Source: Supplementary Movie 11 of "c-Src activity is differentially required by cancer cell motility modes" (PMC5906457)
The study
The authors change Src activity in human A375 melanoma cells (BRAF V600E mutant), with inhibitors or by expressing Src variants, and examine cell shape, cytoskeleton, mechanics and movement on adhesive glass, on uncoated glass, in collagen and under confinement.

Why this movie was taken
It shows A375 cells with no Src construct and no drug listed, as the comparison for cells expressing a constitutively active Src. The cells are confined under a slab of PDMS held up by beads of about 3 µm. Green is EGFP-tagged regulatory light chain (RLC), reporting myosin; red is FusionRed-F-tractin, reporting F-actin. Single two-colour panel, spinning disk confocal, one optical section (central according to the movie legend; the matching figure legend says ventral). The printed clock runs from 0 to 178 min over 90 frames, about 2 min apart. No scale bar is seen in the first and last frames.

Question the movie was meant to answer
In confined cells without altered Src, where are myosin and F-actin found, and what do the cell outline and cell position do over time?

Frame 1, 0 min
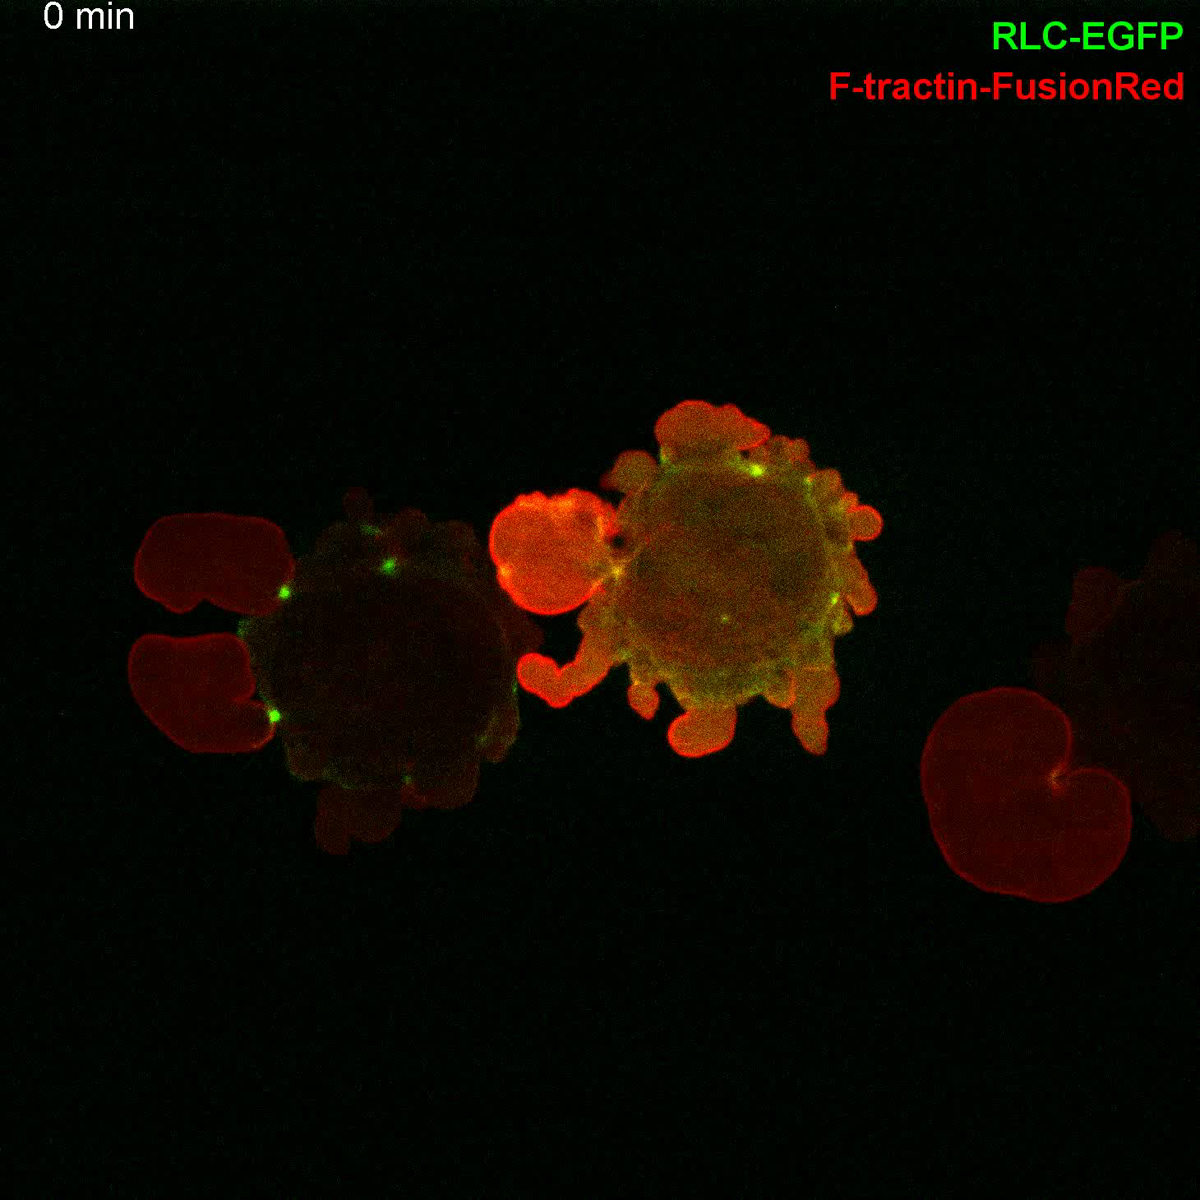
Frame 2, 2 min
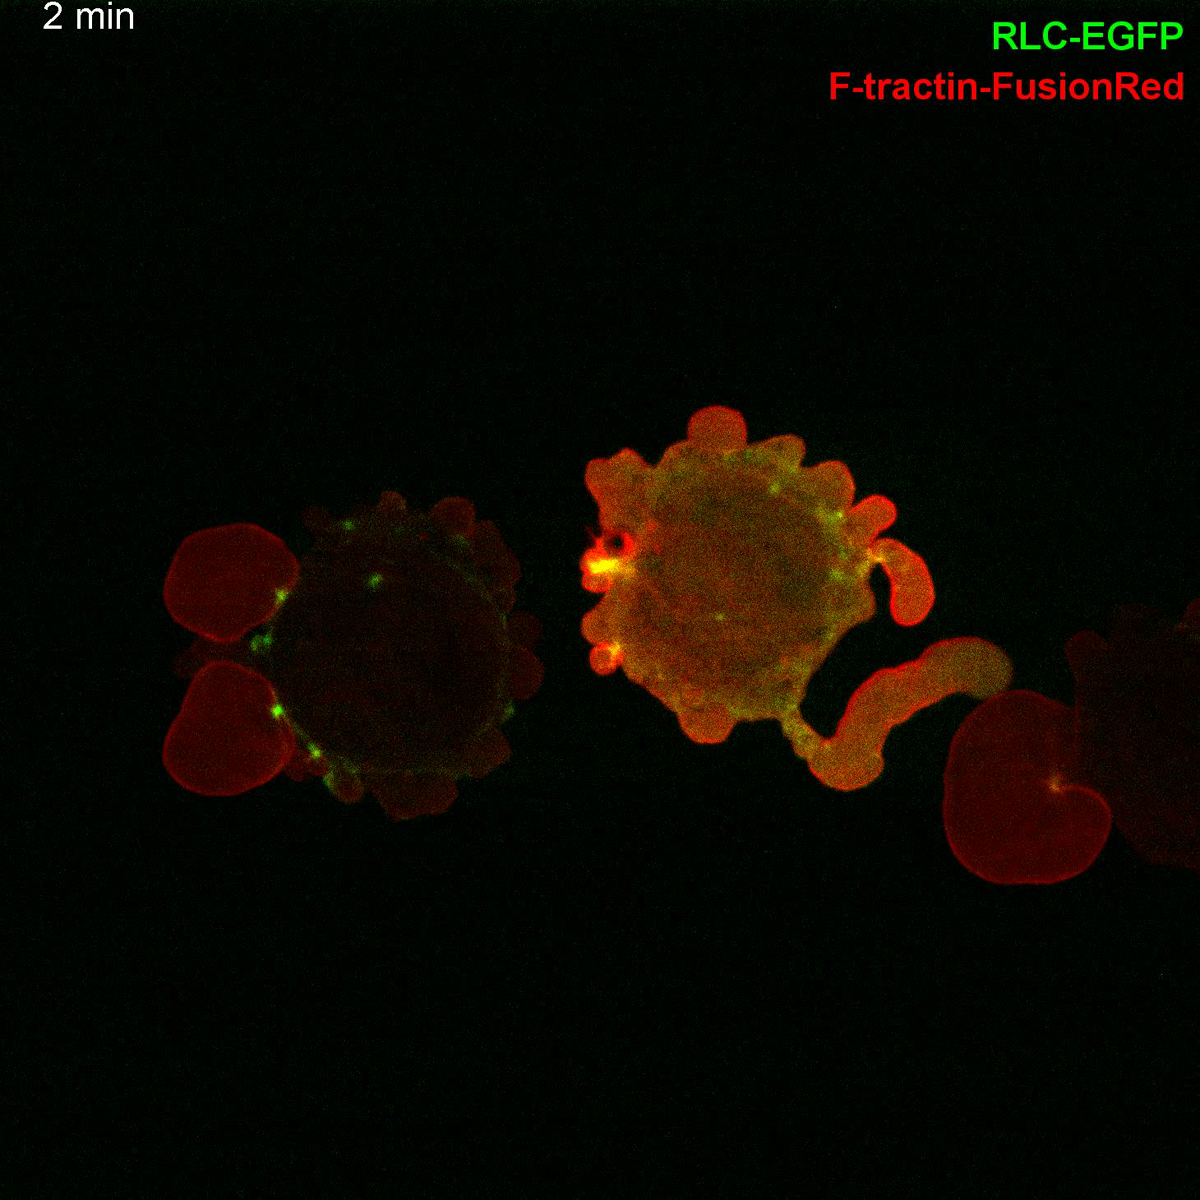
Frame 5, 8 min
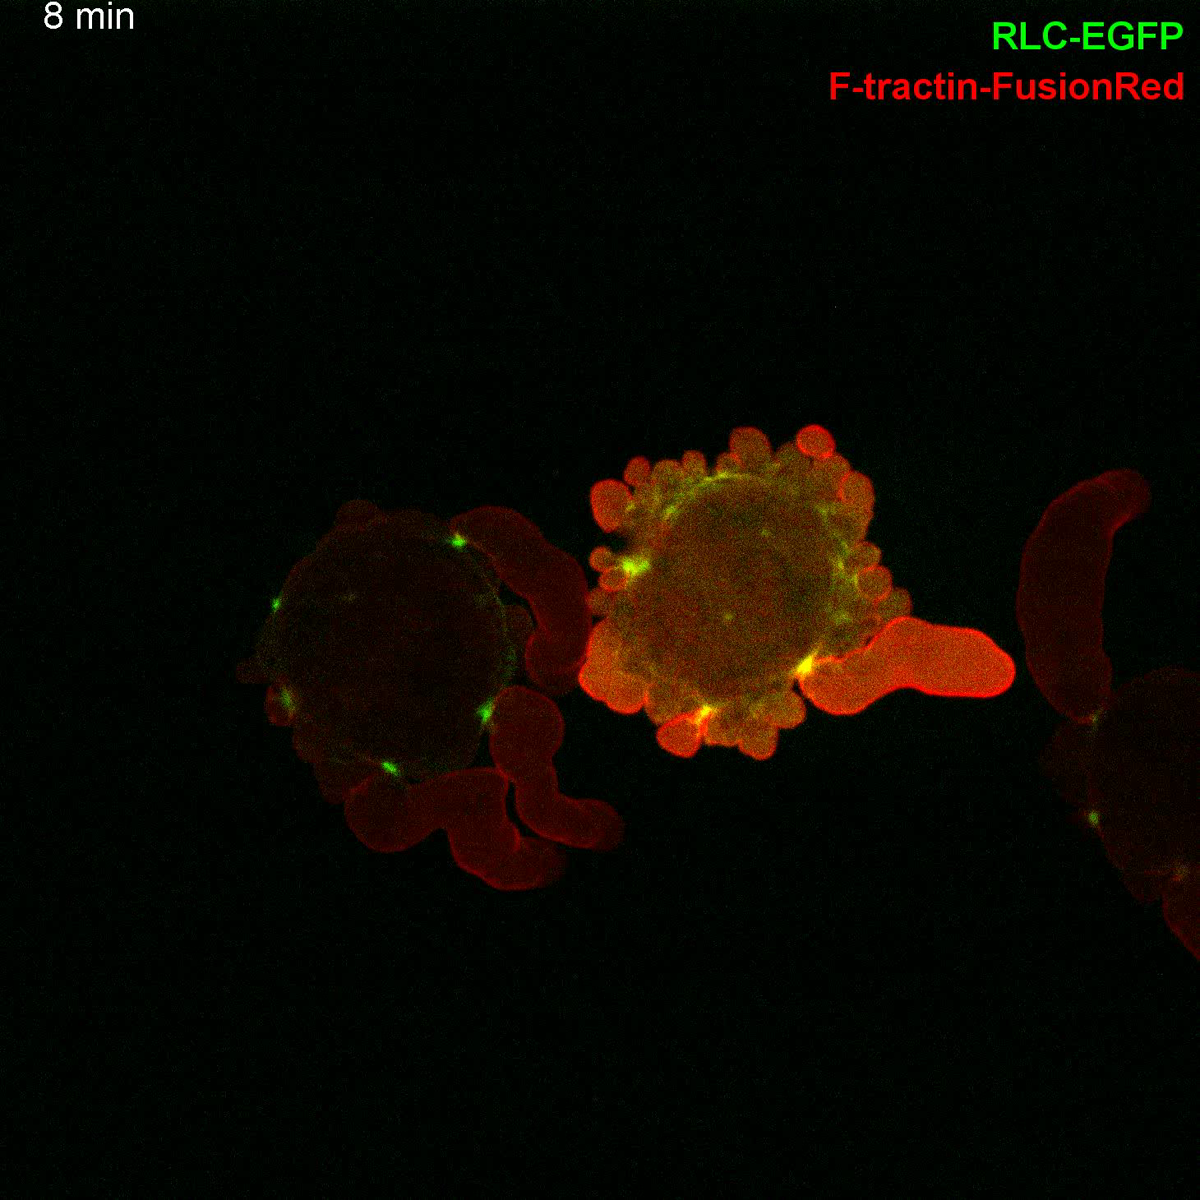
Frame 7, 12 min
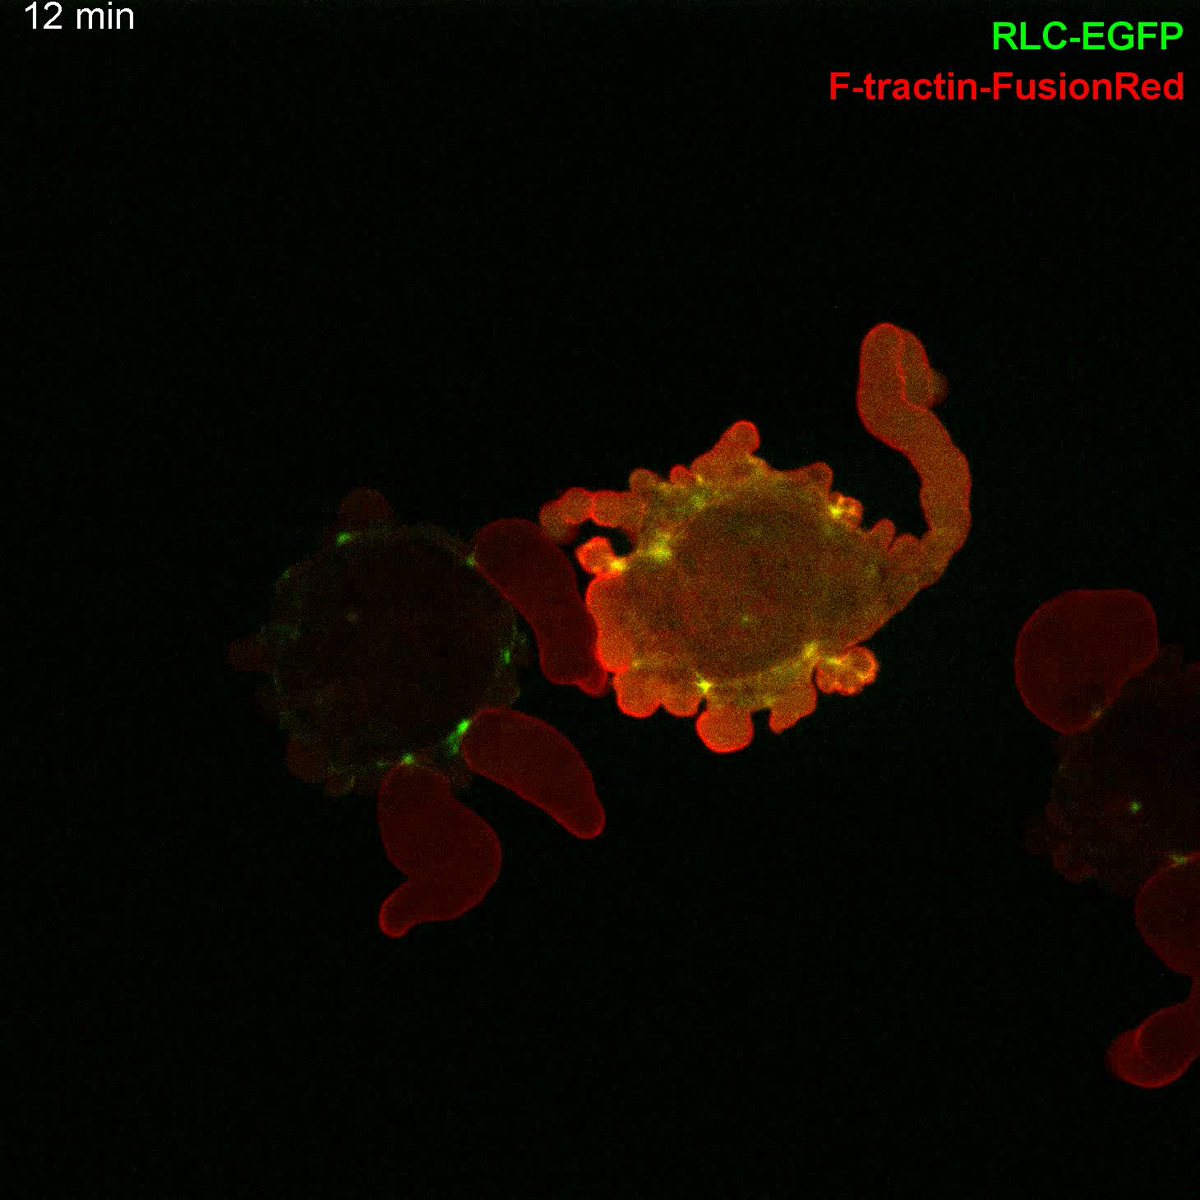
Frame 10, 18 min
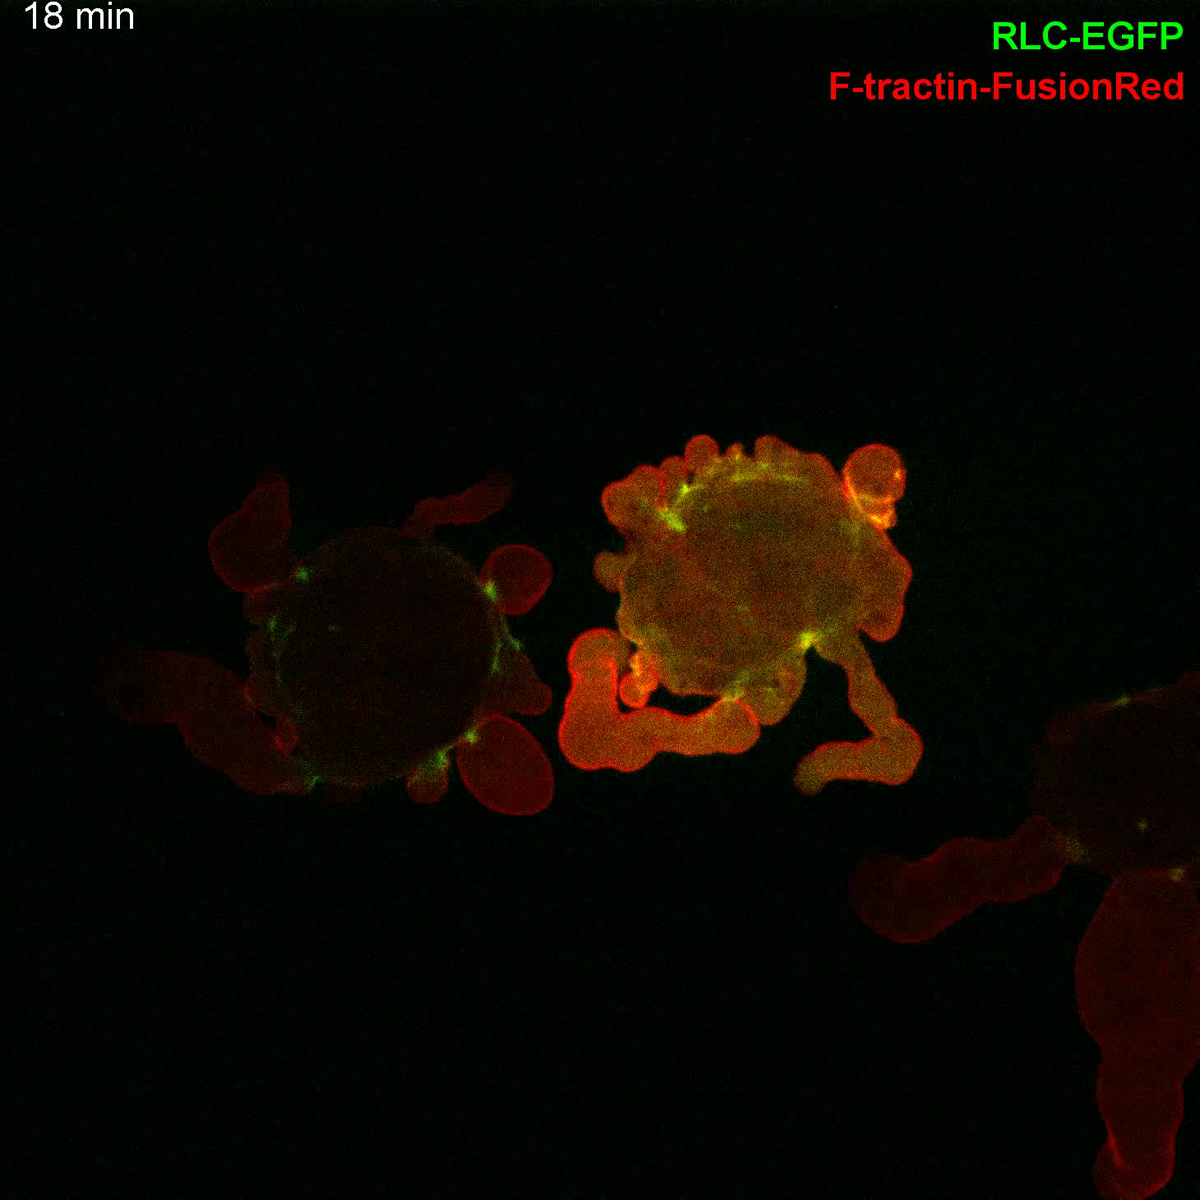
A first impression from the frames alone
A small dark round void keeps reappearing at one fixed place beside the central cell, possibly a spacer bead that anchors or props it. Seen: a small round dark spot lies between body and bleb at 0-2 min. A similar one appears at 70 and 76 min and again at 132 min, with notches in about the same place at 102 and 122 min. By eye these fall at nearly the same field position, although the blebs around them differ. The spot is roughly a tenth of the body width. It is visible only when cytoplasm surrounds it. Early RLC foci (2-14 min) and many later outlets lie close by. Background: the slab is held up by beads of about 3 µm. Inference: the cell may be wrapped around a bead or another fixed obstacle, which could pin the body, hold the gap open locally and favour outlets there. The notes explain the central cell's failure to travel only by competing outlets and poor traction. A pinned cell would be a poor baseline for migration. The alternative is that each void is simply a gap between a folded bleb and the margin.

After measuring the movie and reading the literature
Central cell sits against a fixed bead-like obstacle
In one control cell, a small round spot beside the body stayed dark in all 20 of the movie frames in which cytoplasm surrounded it, as a bead holding up the confining slab would, but whether it holds the cell still was not testable here.

Two tests come first because they could not be run. Without a transmitted-light image the object cannot be named, and without many cells with and without bead contact its effect on movement cannot be measured.

These melanoma cells are squeezed under a slab resting on 3.11 µm beads that are pipetted in with the cells. The first reader saw a dark hole at the left margin of the central cell and asked whether it was a bead.

The hole is real. Cytoplasm surrounds it on all sides in 20 of 90 frames, and in 20 of 20 there is a dark point inside; only 0.15% of 2,649 surrounded control samples along the same margin are as empty as half the ring. Over the whole movie its centre is filled in 3% of frames while its surroundings are filled in 76%. It stays put while the body wanders and the left neighbour travels. Between these frames it is a notch with small blebs parting round it. A folded bleb or an organelle does not explain this. Camera dust is unlikely: the cell edge bends at the spot, and Movie S9 is bright at the same pixel.

A fixed obstacle, probably a bead, is the best reading. One of five other confined movies, S9, has a fixed object that blebs bend past and red cytoplasm does not enter. The match is imperfect. The S9 object is greener, and the void is nearer 2 µm than 3.11 µm by a rough scale, and smaller in the first frames.

Its effect is untested. This body ends about 14 px from where it began, while two neighbours move about 260-270 px. Yet the body can shift by about 60 px, the margin is equally quiet on the opposite side, and similar small gaps occur at other angles. Large blebs peak 60-90° away from the spot rather than at it. Myosin is lowest there, a value biased by the dark disc. Competing blebs with an incidental bead are at least as likely.

The hazard is known. The Methods say phase contrast was used to confirm that beads were not obstructing a cell's path, and two later papers repeat the check. No confined-cell figure that I opened labels a bead at this cell; Fig. 5c appears to show its left neighbour instead. What is left is modest: this one cell should not serve as an unobstructed migration baseline until brightfield rules a bead out.

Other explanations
1. Chance gap between a folded bleb and the margin: rejected for the repeated spot (under 2%). 20 of 20 enclosed frames are dark against 0.15% of control samples. Single larger gaps do occur and inflate the hole in frames 16 and 66.
2. Dust or dead camera area: about 3%. Dark size varies 10-24 px, cell edges notch at the spot, and S9 is bright at that pixel (190), if both crops match. Not excludable from metadata.
3. Debris, or a pit or pillar in the PDMS: about 12%. Round shape and the S9 object favour a bead; brightfield would decide.
4. Vacuole or other organelle: rejected; the spot does not move with the body.
5. For the failure to travel, competing outlets or poor traction with the bead incidental: about 65%, as likely or likelier than pinning. About 35% of untreated cells in the source paper are not migratory (Fig. 4b, S5A).

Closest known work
Nearest: PMC5906457, the source (opened): same assay, beads stated as a possible obstruction and checked by phase contrast. Left as new: only that the central cell of this one published control movie has a fixed bead-like obstacle at its margin.
PMC9053814 (opened, passages): same beads and obstruction check; also describes leader non-mobile cells, in the passages read without beads as cause.
PMC8253594 (opened, passages): same beads and obstruction check.
PMC5532237 (opened, passages): Dictyostelium blebs favour concave margins; no beads in the passages read.
PMC4522647 (abstract only): leader bleb-based migration.
Six searches found no paper measuring how a spacer bead in contact changes bleb sites or travel; that does not show there is none.

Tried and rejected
Per-frame hole detection with a fixed threshold failed as a tracker: compression texture and bleaching gave many false holes. A quiet margin at the void (MAD 3 px) looked like pinning but the notch itself limits the body mask; with the disc filled the spread is matched elsewhere. Unrestricted minimum tracking jumped to background, so a check used enclosed frames and an 18 px limit. Other dark spots in the projections ((302,542), (942,542), (964,708)) lie at edges of swept areas or between cells and were not accepted. RLC enrichment and a bleb-site peak at the void were not found.

